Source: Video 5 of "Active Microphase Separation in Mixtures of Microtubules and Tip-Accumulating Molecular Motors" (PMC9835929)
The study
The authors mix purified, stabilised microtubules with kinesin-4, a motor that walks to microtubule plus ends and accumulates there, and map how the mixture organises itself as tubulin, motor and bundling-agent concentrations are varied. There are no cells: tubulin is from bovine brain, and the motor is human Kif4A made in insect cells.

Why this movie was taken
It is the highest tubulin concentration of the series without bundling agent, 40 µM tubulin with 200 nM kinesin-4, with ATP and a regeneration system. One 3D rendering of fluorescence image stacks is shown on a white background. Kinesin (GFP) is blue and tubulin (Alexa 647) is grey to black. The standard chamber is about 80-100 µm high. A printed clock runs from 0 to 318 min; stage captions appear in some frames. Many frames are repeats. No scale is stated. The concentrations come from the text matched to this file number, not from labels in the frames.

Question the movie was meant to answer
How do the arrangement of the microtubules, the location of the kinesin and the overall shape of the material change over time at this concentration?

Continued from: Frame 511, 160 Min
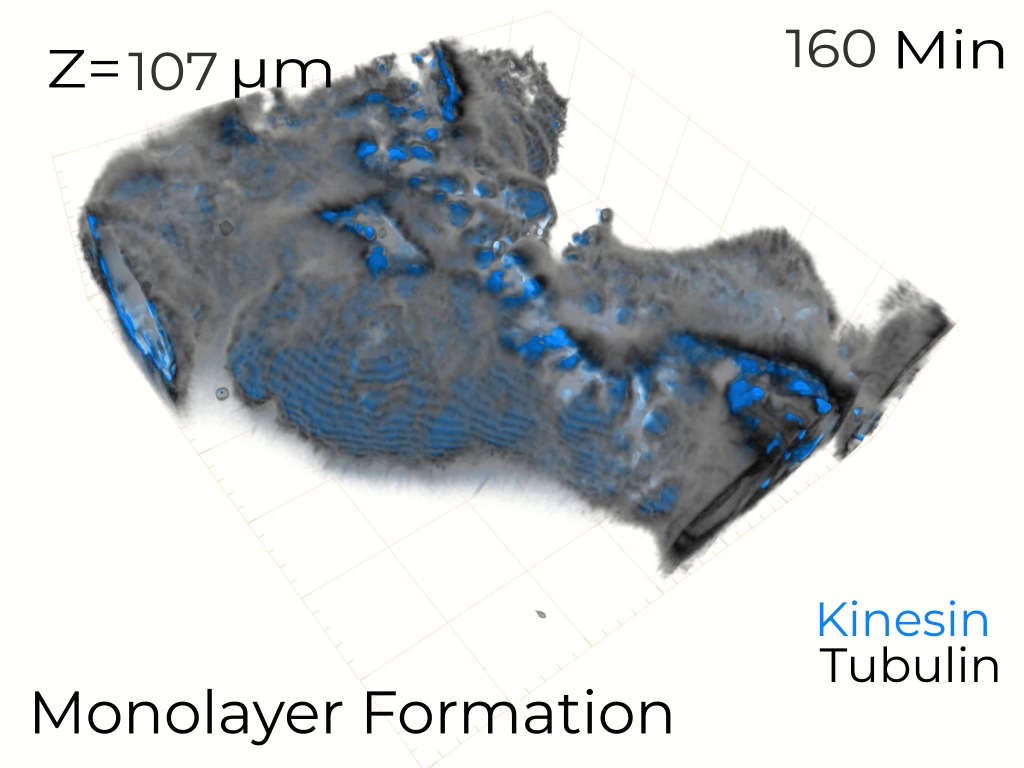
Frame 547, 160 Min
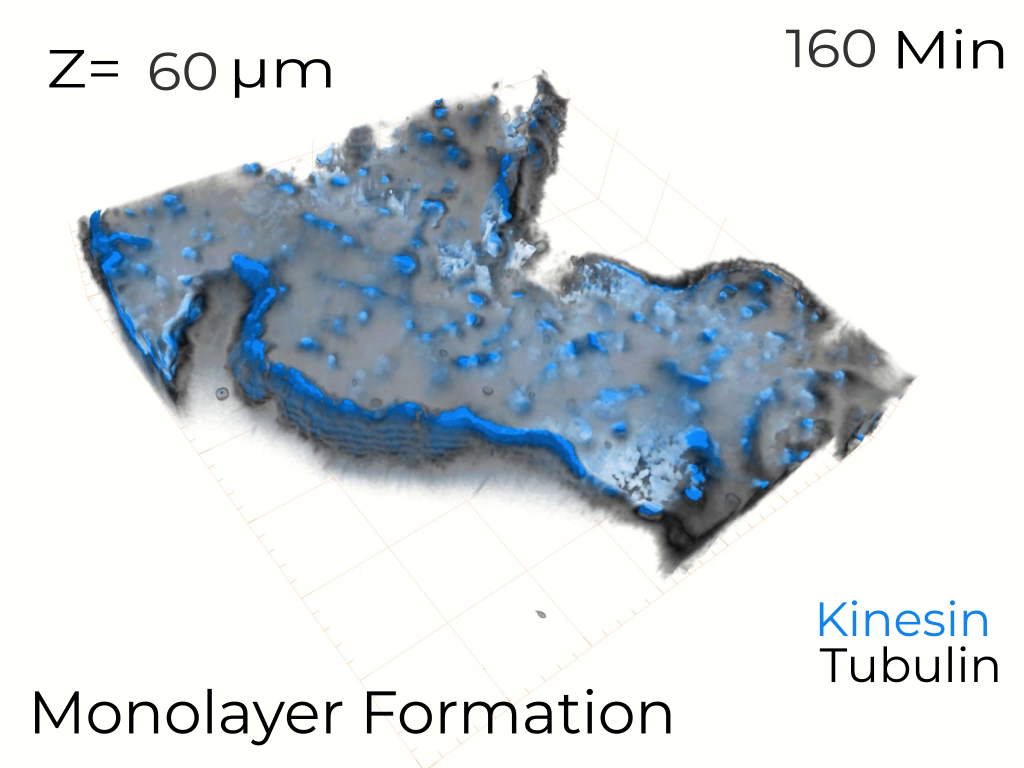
The material does not move here: the clock stays at 160 min while the cut descends from 107 to 60 µm, showing that the plus-end clusters have joined into a continuous sheet along the near margin. The sheet appears in cross-section as a kinesin ribbon, patchy near the top but nearly unbroken from about 83 µm down, with a dense microtubule fringe outside it. As the cut deepens, the ribbon shifts outward, so the sheet slopes like a dome. That confirms the striped kinesin area as its face and strongly supports a monolayer with plus ends inside and minus ends outward, though polarity is inferred.

The inside is less finished. It is paler than the rim but still holds tubulin, with scattered kinesin clumps and short bars, probably plus-end clusters not yet absorbed into a sheet. The lobe across the notch has only a thin kinesin lining, the far lobe is lined mainly on its notch-facing flank, and the head of the notch remains ragged. The side-face loop I called a fold around a lumen now looks more like this same envelope, cut by the edge of the imaged volume.

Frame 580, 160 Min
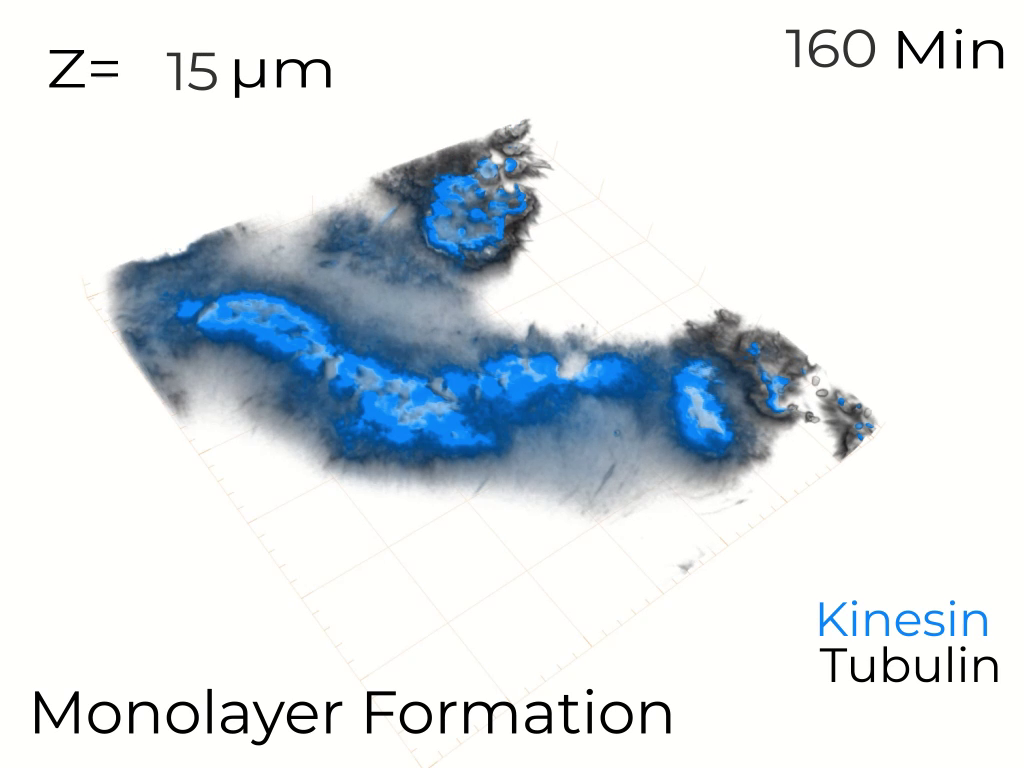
The network is still frozen at 160 min. The cut from 60 to 15 µm shows that the motor-lined sheet curves back underneath, so its plus ends probably line much of an enclosing shell rather than only a dome. Its kinesin ribbon runs along both flanks by 31 µm, closes inward by 23 µm, and at 15 µm survives as elongated patches, probably the shell's floor cut almost face-on. That oblique cut would also make the ribbon look thicker without extra motor.

Microtubules fringe the outside and spread beneath, consistent with minus ends pointing outward. At similar depths at 100 min, kinesin formed branching clusters; by now many have probably merged into this lining. The remaining interior clumps become sparse below about 40 µm.

The shell is folded and incomplete: an arch undercuts the near corner, the far lobe separates into its own kinesin-lined pocket by 23 µm, and the tip of the lobe across the notch keeps only scattered clumps.

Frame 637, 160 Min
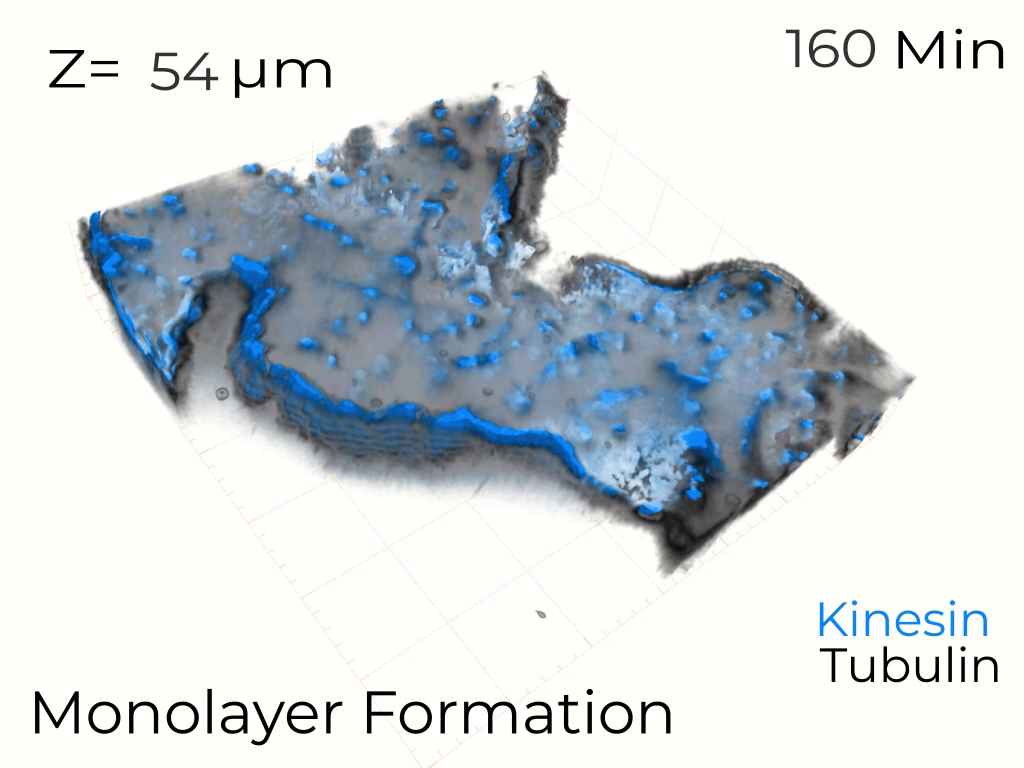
The material is still frozen at 160 min, but rising from the floor to 54 µm shows that the plus-end sheet forms one folded shell. In the lowest section only microtubules and blurred kinesin remain, so the sheet's underside probably lies just above this, with microtubules spreading below it. By 19 µm kinesin lines both flanks of a narrow trough, which widens upward; depth labels on this rising pass read about 6 µm lower than on the way down for the same section. The notch side, which I called ragged, is also largely lined between about 19 and 42 µm.

The far lobe joins the main interior between 29 and 42 µm, so its pocket is a downward fold of this shell. Near the corner, dense microtubules fill the arch below a kinesin-lined edge; by 54 µm a patchy kinesin area, probably the arch's roof cut obliquely, closes over much of it.

At 54 µm the kinesin margin was mostly veiled at 100 min but is now a sharp ribbon, supporting real reorganisation. Numerous interior clumps, and short curved bands at the tip of the lobe across the notch, suggest sorting is unfinished.

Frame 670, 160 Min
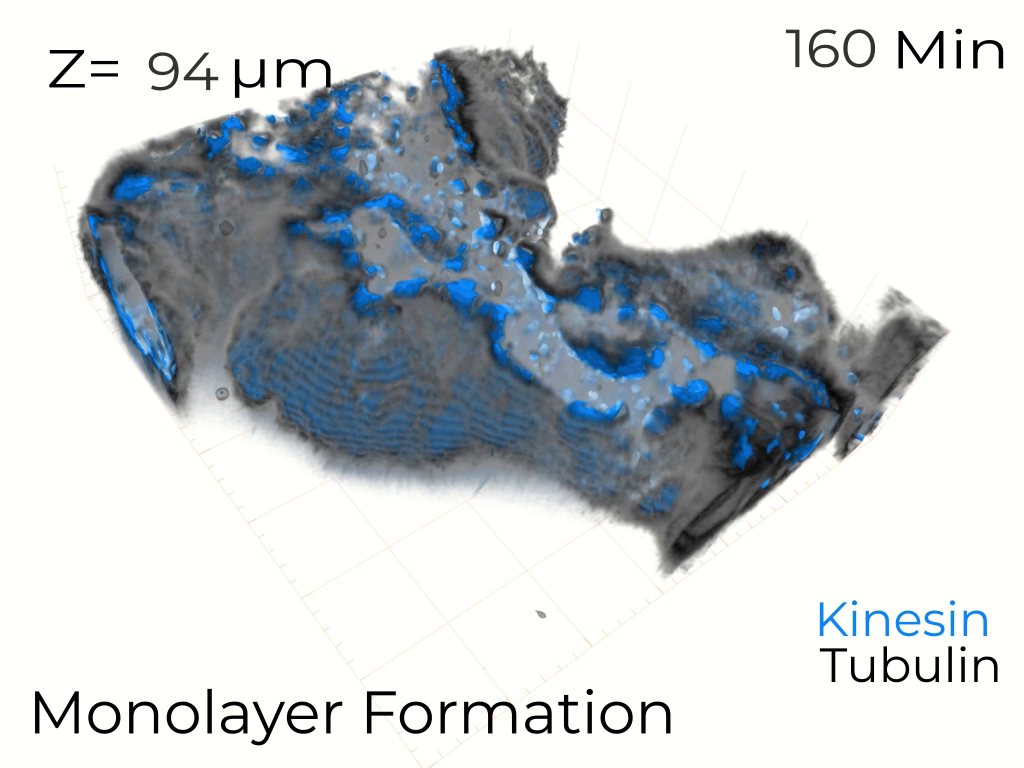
The material is still frozen at 160 min, but the cut from 54 to 94 µm shows how the plus-end-lined shell closes over at the top. The kinesin ribbon moves steadily inward with height, and its microtubule-fringed outer face is exposed behind it, as expected for an inward-sloping roof. The roof is not a simple dome: the near margin buckles into deep scallops by 74-82 µm, and a microtubule-filled cleft nearly cuts off the side-face end by 89 µm. By 94 µm the interior has narrowed to a winding, kinesin-edged channel, with a crescent-shaped inward fold in the lobe across the notch.

The ribbon also breaks into separate clumps near the top, so plus-end clusters there have probably not fully merged, though shallow cuts through a wrinkled sheet could look similar. Numerous small interior clumps and a dense, kinesin-speckled microtubule mass at the near corner also suggest sorting is unfinished.

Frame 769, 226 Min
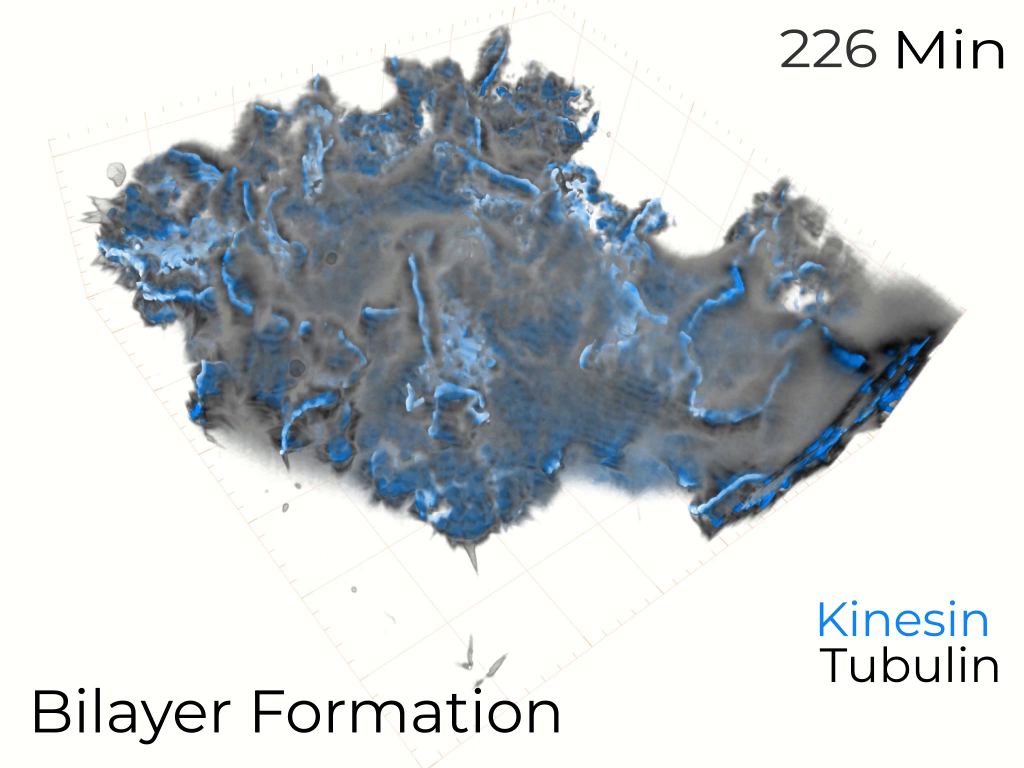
The plus-end-lined shell is now being rebuilt into two-sided sheets, and its contraction has stopped. Until about 207 min the outline keeps its area within about 1% and smooths slightly, so the early changes are internal. At the side face the pale loop shrinks away between about 170 and 185 min, leaving a lobe whose kinesin faces are divided by microtubule seams. The near bulge keeps broad, striped kinesin faces until about 207 min, but by 187-201 min kinesin-rich patches there and beside the waist have grown as the microtubules covering them thin or part. By 213-226 min these areas sharpen into narrow kinesin ridges. The long ridge on the bulge has dense microtubules on both sides, and scattered segments on the lobe across the notch join into a nearly continuous loop.

This is what a bilayer seen edge-on should look like: two monolayers zipped together by motors at their plus-end faces, with minus ends pointing away on either side. The caption agrees, though polarity remains inferred and some ridges could be folds of one monolayer.

From about 207 min the smoothing I compared to surface tension reverses: lobes and spikes roughen the margin and the outline grows slightly. Zipping may buckle the shell, although tearing could also expose its lining.

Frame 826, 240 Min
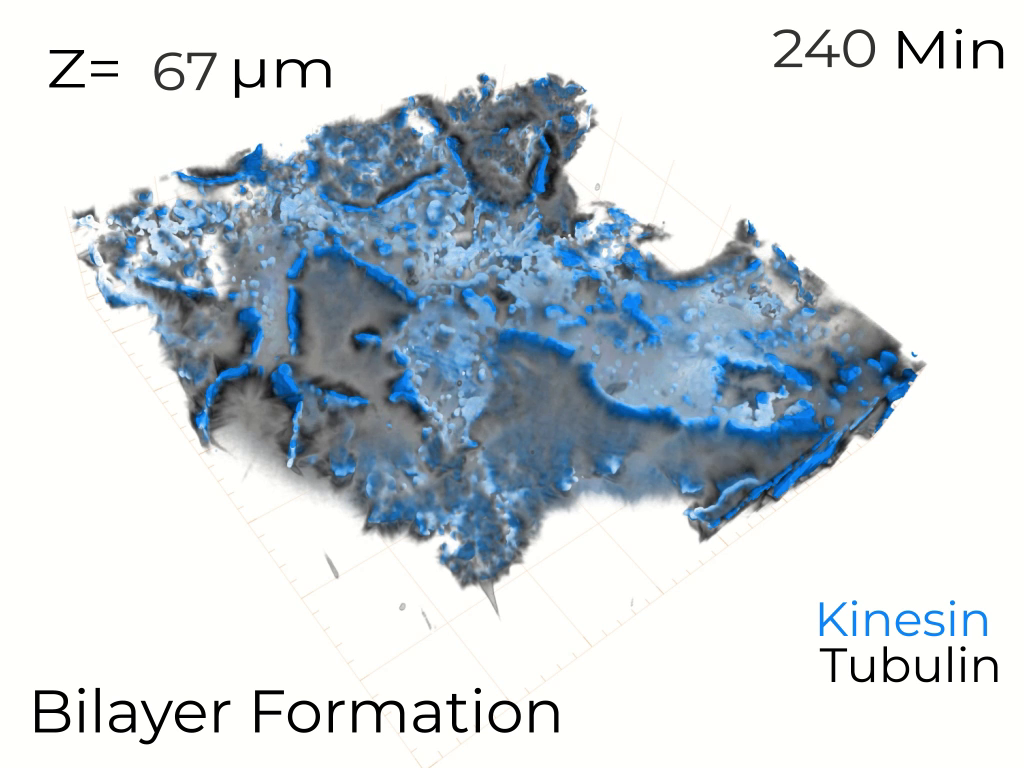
The plus-end-lined sheets are zipping together only locally, and much of the shell is still open beneath the ridges. Between 226 and 240 min a ridge on the lobe across the notch thickens and the long bulge ridge fades. The near bulge pushes out to a point, and the side-face end becomes more perforated, exposing kinesin.

The material is then frozen at 240 min while the cut descends to 67 µm. At the highest sections the ridge beside the notch is a single thick kinesin line with dense microtubules on both sides, as a bilayer would be. Around 89 µm this and neighbouring ridges on the lobe separate into paired kinesin lines bordering a paler space. By 77 µm this is a broad lumen containing kinesin-rimmed microtubule islands that mostly shrink or vanish deeper, as expected for roof folds hanging inward. Plus ends probably face the lumen throughout, with opposing faces binding only where folds touch near the top. Much of the loop on this lobe is therefore folded monolayer.

Other bilayer candidates are short kinesin lines with dense microtubules on both sides, near the back margin and near flank. Scattered interior clumps may be unsorted material or torn lining.

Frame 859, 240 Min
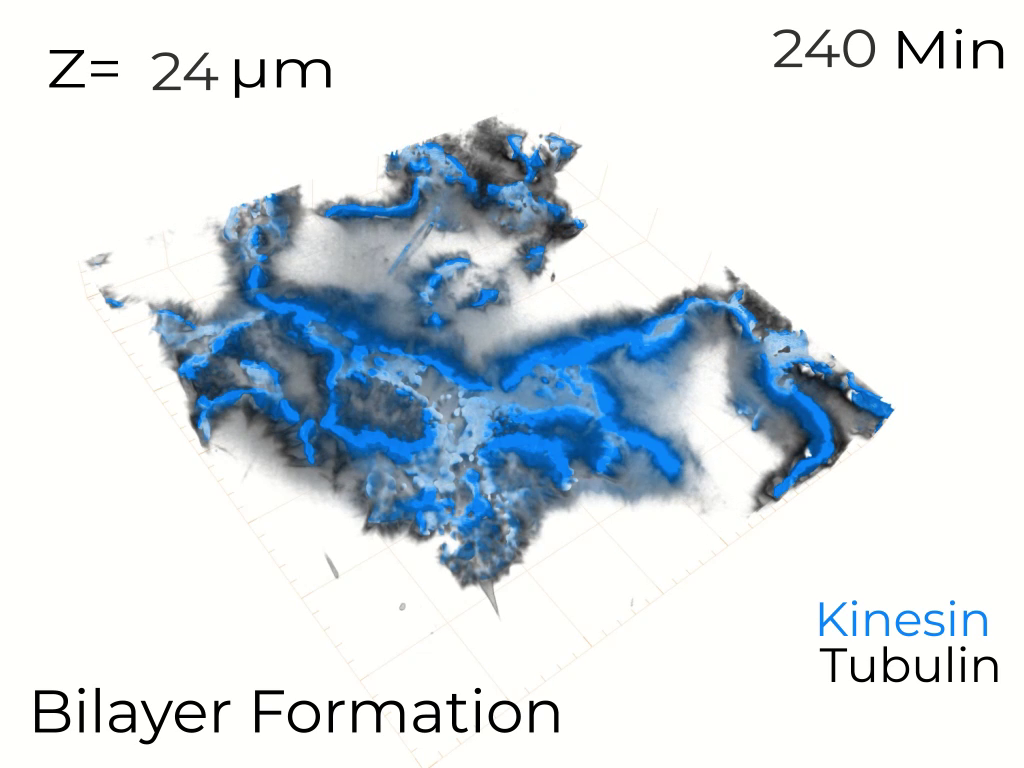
The material is frozen at 240 min, but the cut from 67 to 24 µm shows that the plus-end-lined shell branches into separate pockets below. A microtubule-filled cleft starts dividing the far lobe from the main body by 59 µm and crosses between them by 52 µm. On the same downward pass at 160 min these regions were still partly joined at 39 µm and apart by about 31-23 µm, so the fold has probably deepened. Part of the far-lobe lining then shrinks to a broken kinesin crescent by 24 µm, as expected near a pocket's floor.

The main lumen narrows into branching, kinesin-edged troughs, with microtubules fringing the outside. Under the lobe across the notch, a pale gap bordered by microtubules and then kinesin opens from below: probably outside space under an arch, not another lumen.

Where the troughs narrow, opposing plus-end faces could meet and zip. The thick kinesin band at the outer tip of that lobe, flanked by dense microtubules on both sides by 32-24 µm, is another strong bilayer candidate. Some other thick bands may be monolayer floors cut obliquely.

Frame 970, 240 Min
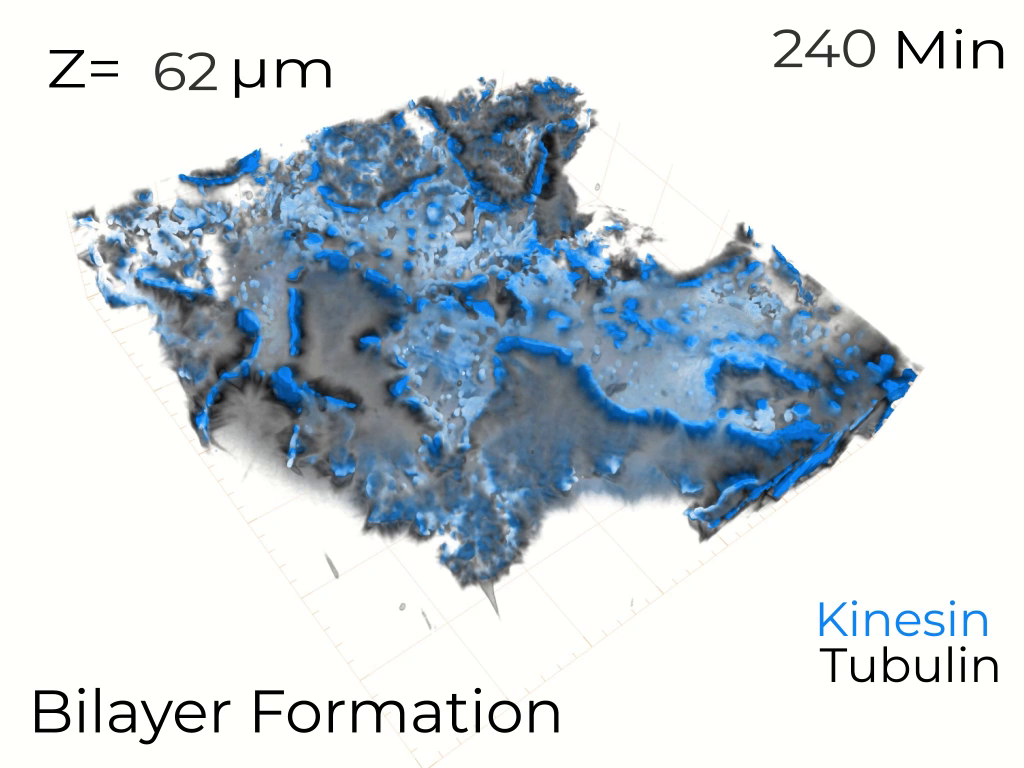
The material is frozen at 240 min, but the cut down to the floor and back to 62 µm shows that the plus-end-lined shell now ends below in branching keels. Sharp kinesin bands persist into the lowest sections, where at 160 min kinesin was only blurred, so the shell has probably sagged or been pulled down there; the uncertain depth labels at 160 min leave the distance unclear. Several bands stay thick at 12 µm, then open upward by 24-37 µm into kinesin-edged troughs. Opposing plus-end faces may be zipped in these keels, though the curved floor of a single monolayer could look similar.

Rising sections support two earlier readings. The gap under the lobe across the notch becomes a microtubule-bordered hole ringed by kinesin at 49 µm, then is largely covered by 62 µm, as expected under an arch. The far lobe's kinesin crescent widens into a cup, confirming a pocket floor, and joins the main lumen above about 49 µm. Microtubules also fill inlets outside the kinesin ribbon, so the lining remains extensively folded but mostly unzipped at mid-height.

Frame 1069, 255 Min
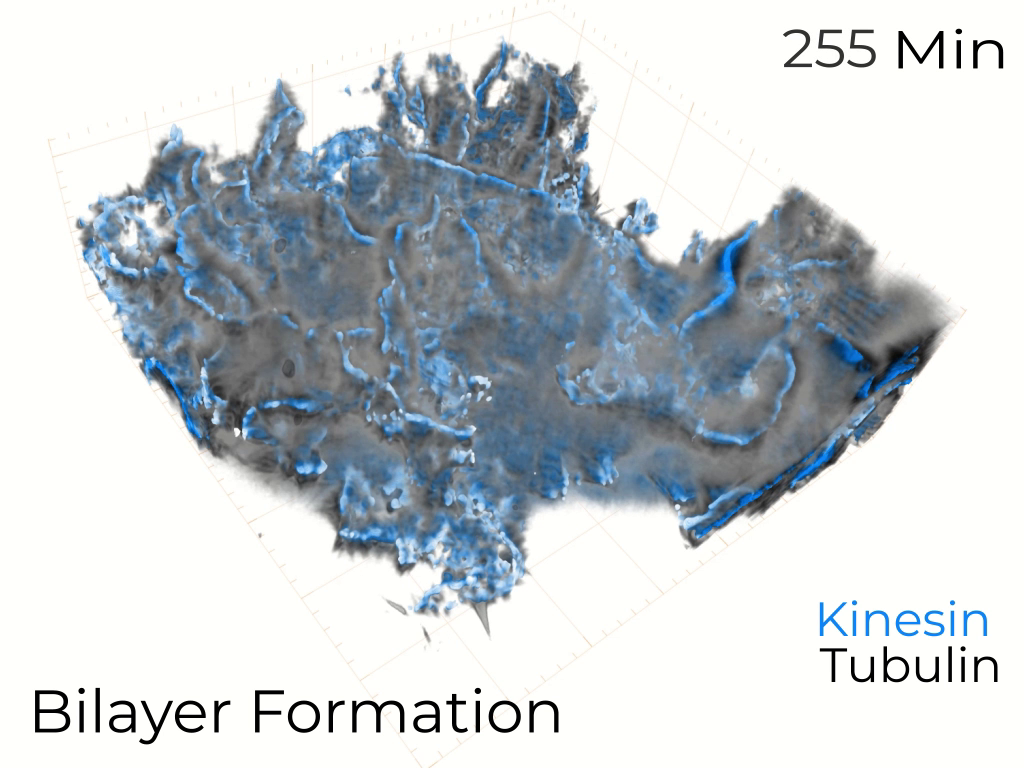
Opposing plus-end faces now appear to be meeting along narrow seams near the top of the material, while its margins tear open. At the frozen 240 min, raising the cut through the lobe across the notch shows kinesin-rimmed islands enlarging and joining the roof by 86 µm, so they are indeed downward folds. The lumen between them shrinks to channels and, by 97 µm, largely to single kinesin lines. The thick one near the notch again has dense microtubules on both sides, the same pattern as on the way down, although a sharp monolayer crest remains possible.

When time resumes, that lobe barely changes by 255 min, but the main body remodels. Winding kinesin lines become clearer there, and gaps split the back margin into spikes, some with a kinesin line between microtubules, as expected for bilayer fins. The near bulge frays and exposes kinesin. Local zipping probably pulls on neighbouring sheet and tears it, though tearing alone could also expose the lining.

